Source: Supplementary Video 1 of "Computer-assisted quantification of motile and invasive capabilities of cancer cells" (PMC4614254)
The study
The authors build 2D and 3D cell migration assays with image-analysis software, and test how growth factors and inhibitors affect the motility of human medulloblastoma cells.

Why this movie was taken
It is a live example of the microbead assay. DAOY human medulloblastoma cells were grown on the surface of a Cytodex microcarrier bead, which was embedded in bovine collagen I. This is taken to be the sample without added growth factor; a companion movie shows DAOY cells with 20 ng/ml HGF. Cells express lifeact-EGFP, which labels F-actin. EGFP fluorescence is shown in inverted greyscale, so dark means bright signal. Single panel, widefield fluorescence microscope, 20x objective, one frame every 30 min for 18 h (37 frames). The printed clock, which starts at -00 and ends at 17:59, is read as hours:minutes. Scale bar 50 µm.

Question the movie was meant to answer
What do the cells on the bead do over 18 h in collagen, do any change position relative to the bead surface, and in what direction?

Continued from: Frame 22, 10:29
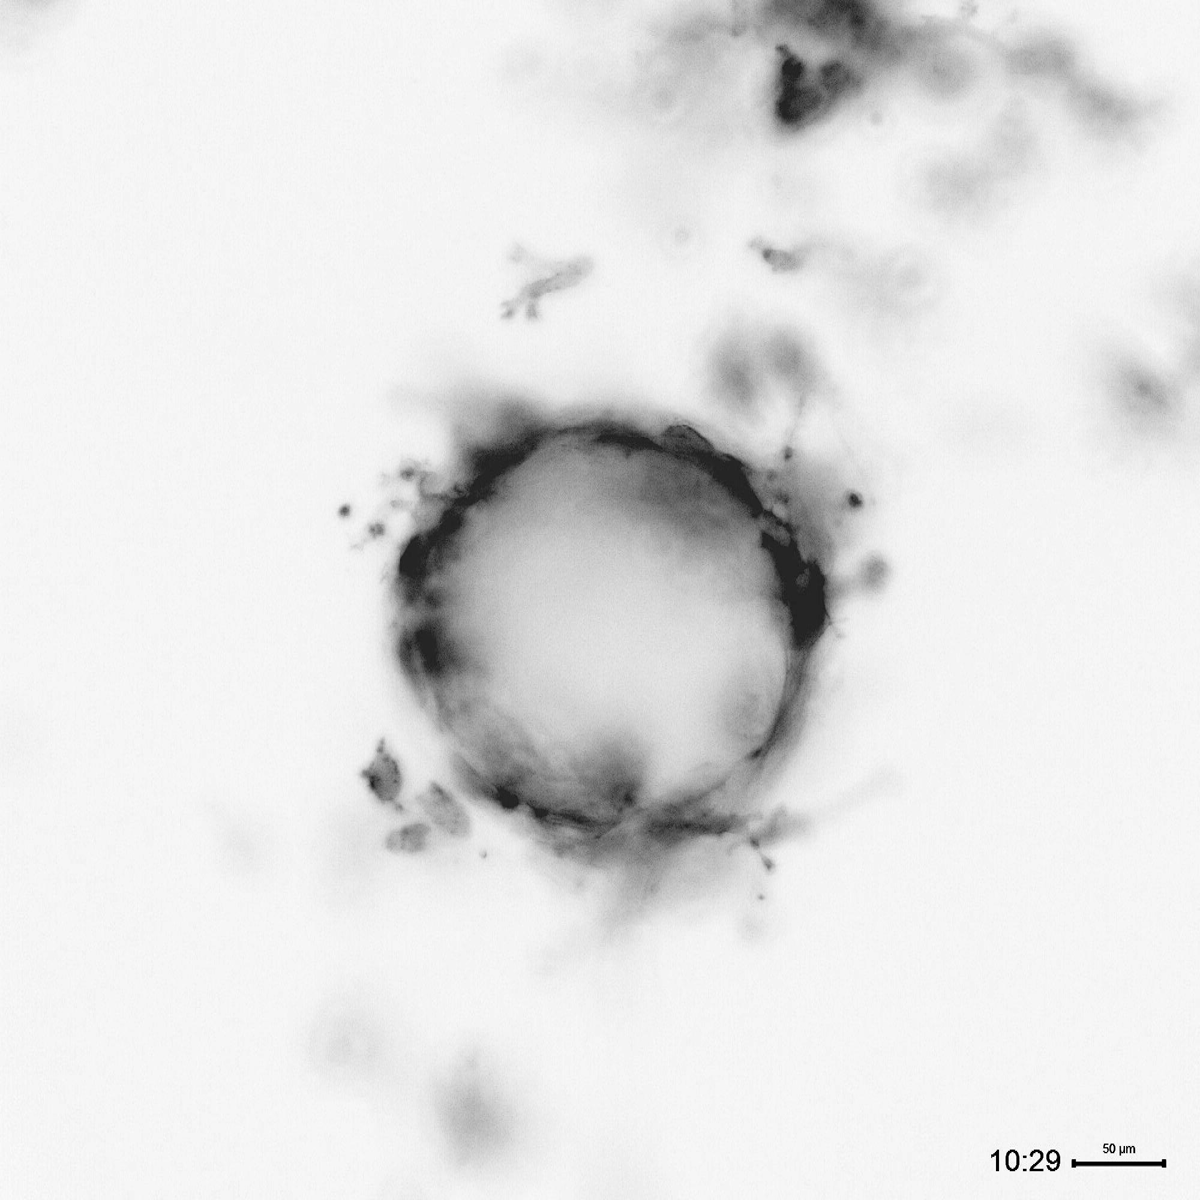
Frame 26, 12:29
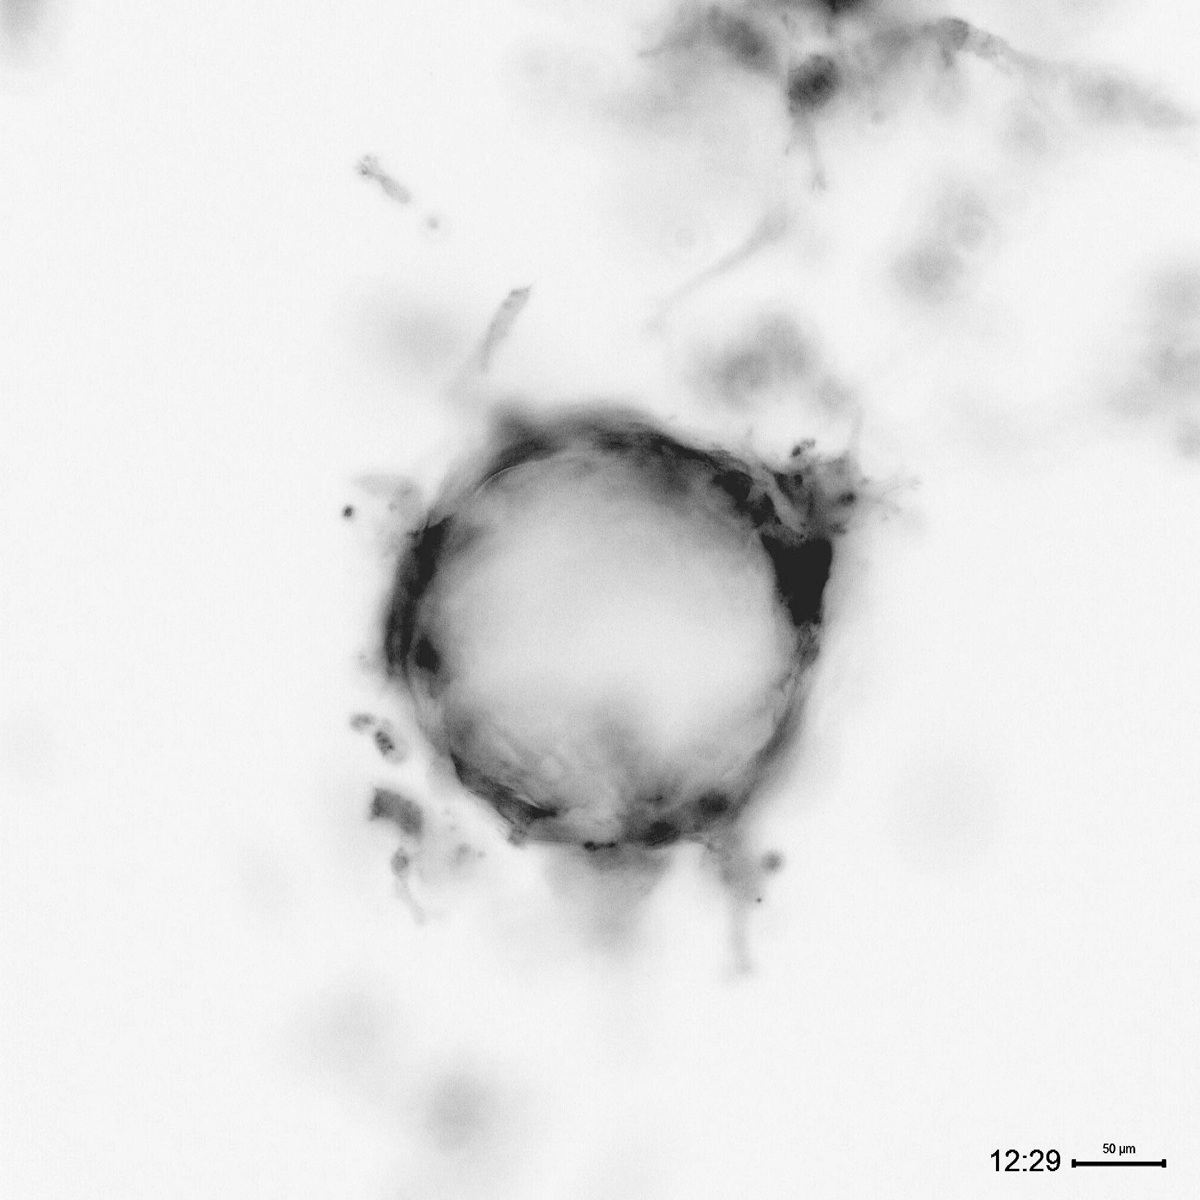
The DAOY cells again draw back on the underside while the spindle in front of them goes its own way. By 10:59 the actin-rich band had shortened and its cells gathered along the curve, so that exit attempt has failed for now. The spindle withdrew its first outward process by 11:29–11:59 and built a new one nearly at right angles to it, straight away from the bead, reaching roughly 90 µm out by 12:29. A compact actin-rich dot sits where its body had been, perhaps a piece left behind. It has repolarised in the collagen, though blur at 11:59 makes its outline uncertain.

Off the thick flank, the free bodies stretched and separated into several pieces, and the outermost sent a thin process to about 70 µm from the bead, so these too are engaging collagen.

On the opposite upper flank, a ragged, pale actin-rich mass now projects 30–35 µm, with fine tips near 70 µm, while the dense compact cell beside it keeps its base on the bead. It partly came into focus.

The free pale body stretched into a V and by 11:59 was two pieces, now about 100 µm apart. It never rounded as for mitosis, so it probably tore under opposing pulls, unless two bodies had overlapped. The thin arm that went off alone may be a cell fragment; the wider piece is more likely the cell body.

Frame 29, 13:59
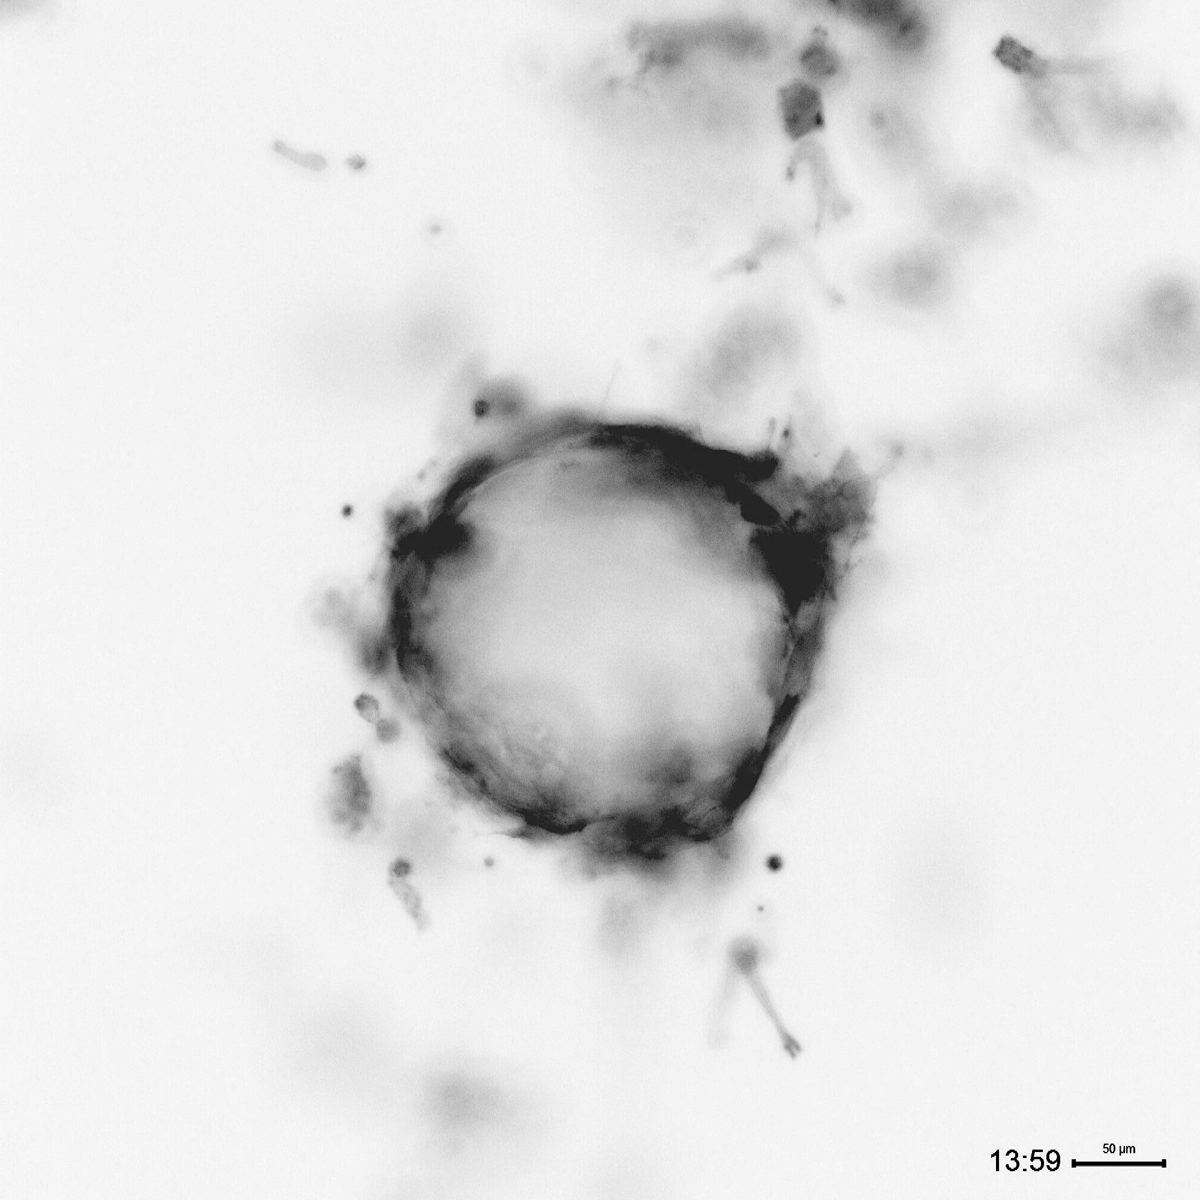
The clearest outward traveller is the pale spindle beneath the bead, now migrating freely through collagen. Its tip advanced steadily, from about 90 to 140 µm beyond the bead, while its rear stayed joined by a faint strand until at least 13:29. By 13:59 the strand was gone and a rounded body lay about 80 µm out, with a straight fork-tipped process ahead of it and a second, blurred arm beside that one. This fits a gripping front followed by rear release, probably driven by actomyosin contraction. A rounded body with processes some 50 µm long looks like a whole cell rather than a shed piece, though no nuclear label confirms it. The compact dot stayed behind where the body had been.

The bead cells remain loyal to their substrate. The dense compact cell and its ragged front hold their place without extending farther, while cells below them stretched into a taut actin-rich band along the curve. On the thick flank, one compact mass gathered at 12:59 and dispersed by 13:29; at 13:59 a blurred body begins to show just outside the curve there.

The torn pieces diverged: the farther moved roughly 45 µm away and shed a dot, while the nearer shifted towards the bead and blurred. Repeated splitting without rounding suggests that the farther piece is a fragment.

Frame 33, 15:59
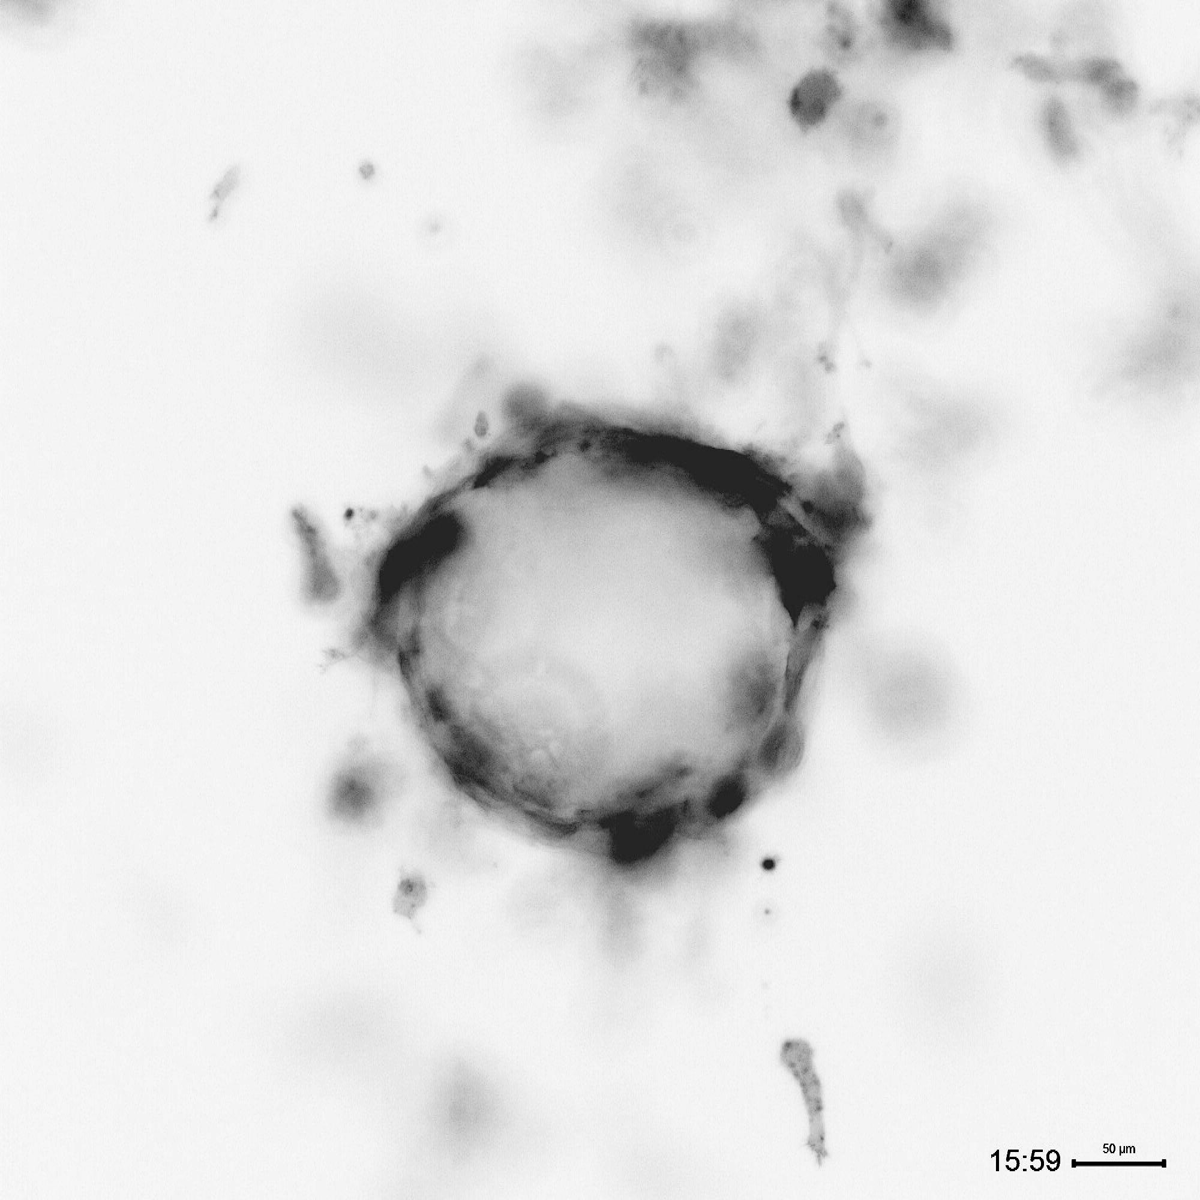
The pale spindle is now the clear long-distance migrant, and its movement shows how front and rear are coupled in collagen. Its tip advanced steadily from about 140 to 200 µm beyond the bead, while its rear stalled between 14:59 and 15:29 and then caught up by roughly 25 µm in the final half hour. Probably the front keeps gripping fibres until contraction frees the rear adhesions; a knob at the rear at 15:29 stayed behind as a faint dot, so the cell leaves residue along its track. Overall it travels about 30 µm/h outward, and at 80–90 by 18 µm it has the size of a whole spread cell. The farther torn piece also moved about 45 µm, while its shed dot hardly shifted, so drift of the gel does not explain this.

On the flank opposite the ragged front, a second body drew away from the bead edge. It was a blurred lobe against the coat, then a branched form still bridged to the coat at 15:29, and by 15:59 a separate elongated body about 60 by 20 µm, centred nearly 50 µm out. It has probably detached, although it also rose into focus.

The bead cells stay put: the taut band broke into compact cells, another cell spread along the curve, and the ragged front's fine tips shortened.

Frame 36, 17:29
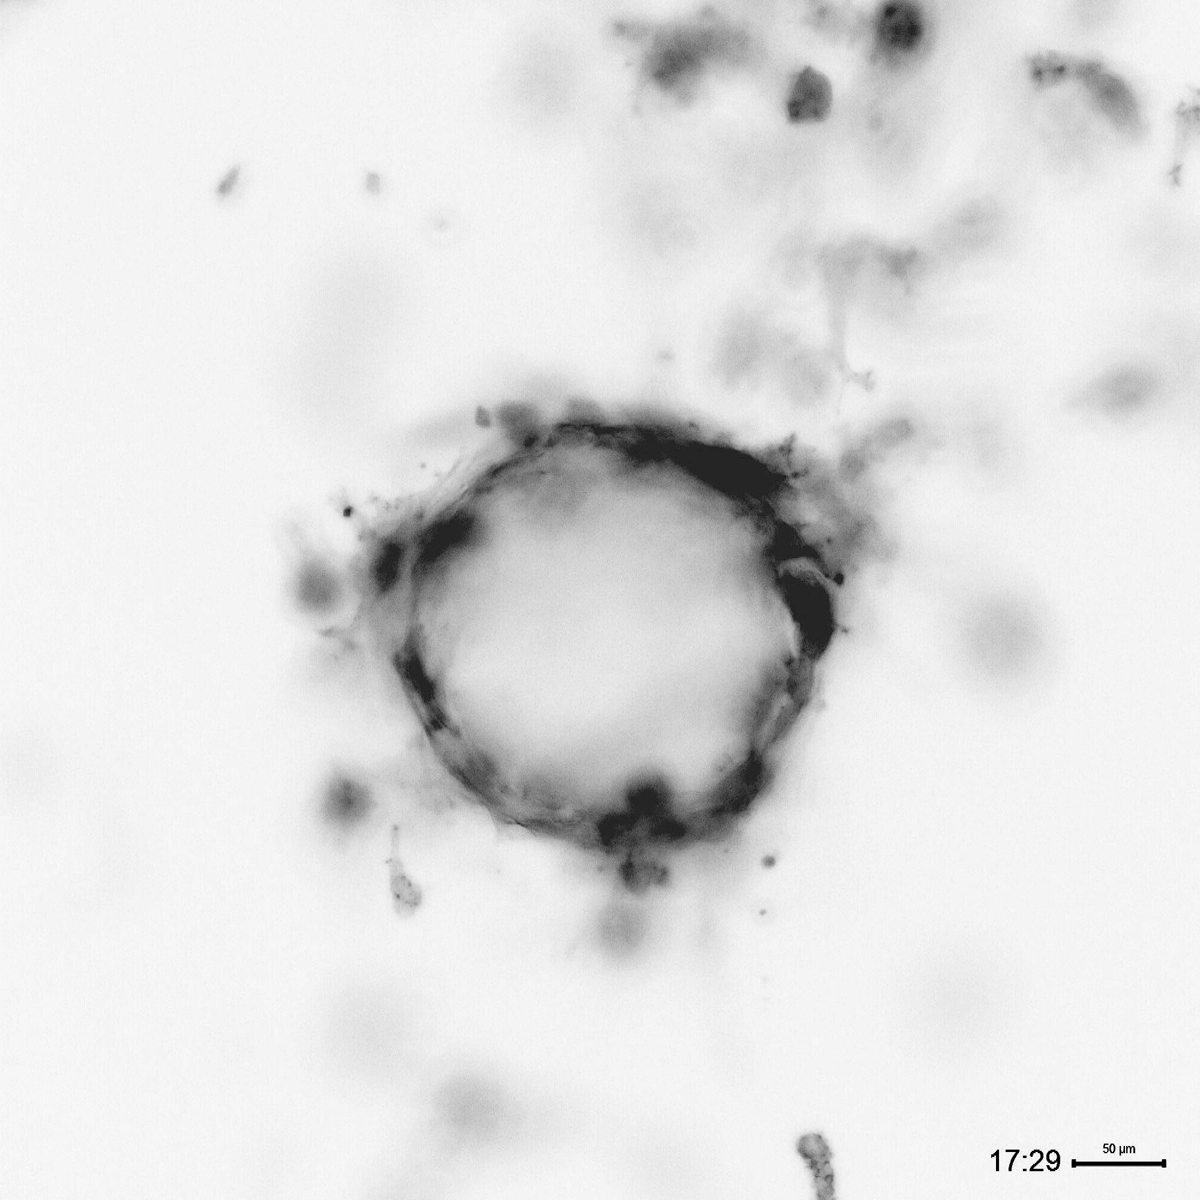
The DAOY cells end this interval much as before: bodies rearrange on the bead while a few pale, cell-sized bodies move or pause in the collagen. The pale spindle beneath the bead keeps its outward polarity. Its rear advanced about 50 µm, with roughly half of that in the last 30 min, and its tip left the field, consistent with repeated rear release. A dot along its track barely moved, so gel drift cannot explain this.

A similar departure may be starting on the underside. A compact mass pushed out a pale lobe by 16:29, and by 16:59 a small rounded body lay just off the bead. By 17:29 it was lobed, with a blurred body farther out, though the two need not be related.

Other travellers paused. The body that left the opposite flank had rounded by 16:29 to about 22 µm across, as a whole cell would, and then stalled; the farther torn piece shortened. Beside the ragged front, the dense cell slid along the curve, leaving a paler front and a blurred extension reaching about 75–85 µm, possibly a separate body.

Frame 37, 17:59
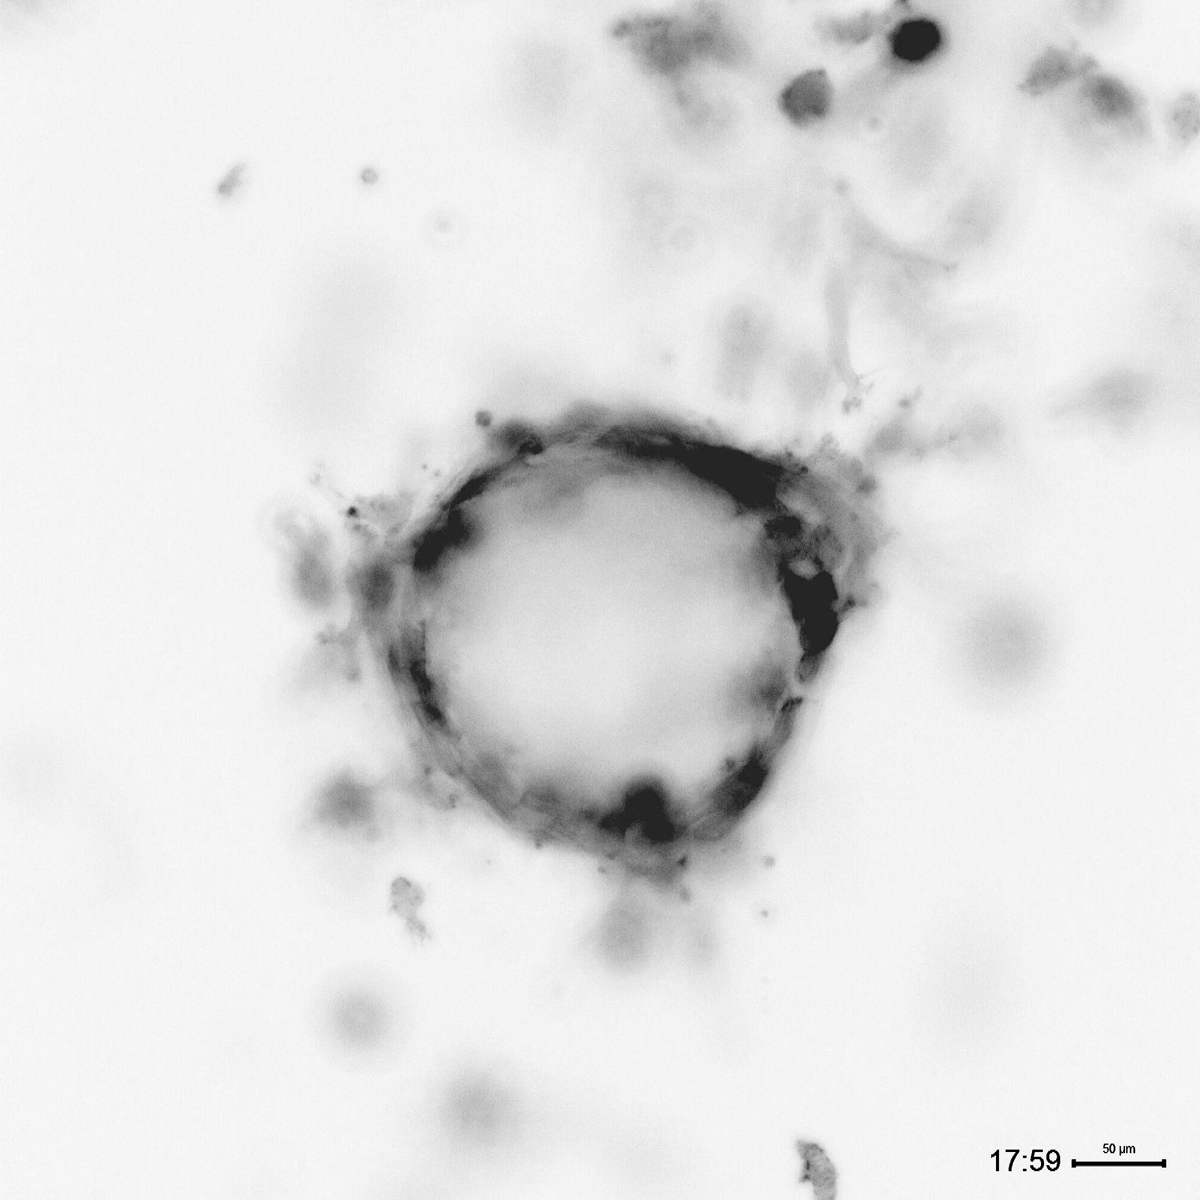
By 18 h, the DAOY cells around this bead mostly keep crawling along its surface and probing the collagen reversibly. The underside departure I suggested has not been completed: its lobed body has blended into a pale layer against the curve, either spreading back onto the bead or slipping out of focus, and the blurred body farther out has not advanced. The dense cell and its neighbour still hold the bead beside the ragged front, whose pale actin-rich sheet has broadened, or risen into focus, without a body following.

The travelling spindle has paused, its rear moving only a few micrometres, as expected between adhesion releases. Another pale body, about 70 µm out, withdrew its bead-facing process and now has a short outward one, so its polarity may have reversed.

Outward travel thus belongs to a few pale bodies. Their paleness does not mark them as fragments: single spread cells should look paler than stacked cells seen edge-on at the bead's rim, and the main travellers are as large as whole cells. Most are therefore probably DAOY cells that have left, consistent with weak basal invasion without HGF, while the coat itself persists.

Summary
DAOY cells on the bead choose between adhesion to the curved surface and traction on collagen, using actin-driven protrusion and probably integrin grip and actomyosin contraction. Over 18 h, most actin-rich bodies kept to the bead. The thick starting group broke up by 05:29, and cells repeatedly flattened, rounded and crawled until they covered the surface more evenly.

Probing of collagen began by 01:29 and by 05:29 included fork-tipped processes of about 50 µm. One had broken by 06:29, leaving its tip in the gel, and an actin-rich band that ran off the underside around 10:29 drew back. A few bodies did leave. Pale, cell-sized bodies parted from the thick arc by 05:59 and stalled 30–35 µm out. A spindle beneath the bead, first a bead-attached process, repolarised between 10:59 and 12:29, lost its last visible link between 13:29 and 13:59, and had its tip about 200 µm out by 15:59. A ragged actin-rich front, clear from 12:29, broadened by 17:59 without an obvious body following. Pale bodies in the gel became commoner, though some may have drifted into focus or come from the neighbouring cluster.

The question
Largely answered for this bead. Cells do change position, mainly along the bead: compare -00, 05:29 and 10:29. Outward movement is mostly reversible protrusion, with a minority of departures: bodies at the thick arc (05:29 to 07:59), the spindle (13:59, 15:59, 17:29; about 30 µm/h) and a body nearly 50 µm off the thick flank at 15:59, whose departure is less certain because it also came into focus. The main travellers have whole-cell dimensions, so weak invasion without added growth factor is the likeliest reading. A single focal plane hides exits above and below, and no nuclear label proves that each is a complete cell.

The companion movie with HGF shows the contrast. Similar pale bodies leave in large numbers: the strongly labelled share of the bead's rim zone fell from about 64% to 14%, against 23% to 18% here, and signal in the surrounding gel rose from about 9% to 79% of the area, against 6% to 35%. These areas include blur, the HGF bead began with a much denser coat and a different display scale, and each condition is one bead, so they do not give an effect size. Published work with this bead assay found massive HGF-induced dissemination of DAOY cells, blocked by a c-Met inhibitor (PMC4302160).

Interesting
1. The travellers look paler than bead cells but are not small: the spindle measured about 80–90 by 18 µm, and two bodies that rounded (08:29, 16:29) were 20–23 µm across. They are probably single cells, seen against a rim where overlapping cells saturate the display. One body, apparently from the neighbouring cluster, seemed to tear in two by 11:59, and its thin arm travelled alone, so fragments may occur as well. Confidence is high for motility, moderate for identity. A nuclear label with confocal stacks would decide.

2. Actin-rich tips and dots stayed in the gel after processes broke (06:29) and along the spindle's track (15:59, 17:59). One began as a knob at the spindle's rear at 15:29. They may be anchored remnants, migrasome-like vesicles or debris. I am fairly sure they persist, unsure of their nature. Membrane and integrin labels with collagen reflection imaging, or electron microscopy, would help, as would testing whether later cells follow them.

3. The spindle's front advanced steadily while its rear stalled and caught up in steps of roughly 25 µm (15:29–15:59, 17:29), suggesting that rear release limits its speed. Other invasive cells in 3D matrix retract the rear through RhoA–ROCK1/PKN2 contractility (PMC6863396). Confidence is moderate, given 30 min sampling. Imaging every minute, with ROCK or myosin inhibition, should show lengthening stalls if contraction frees the rear.

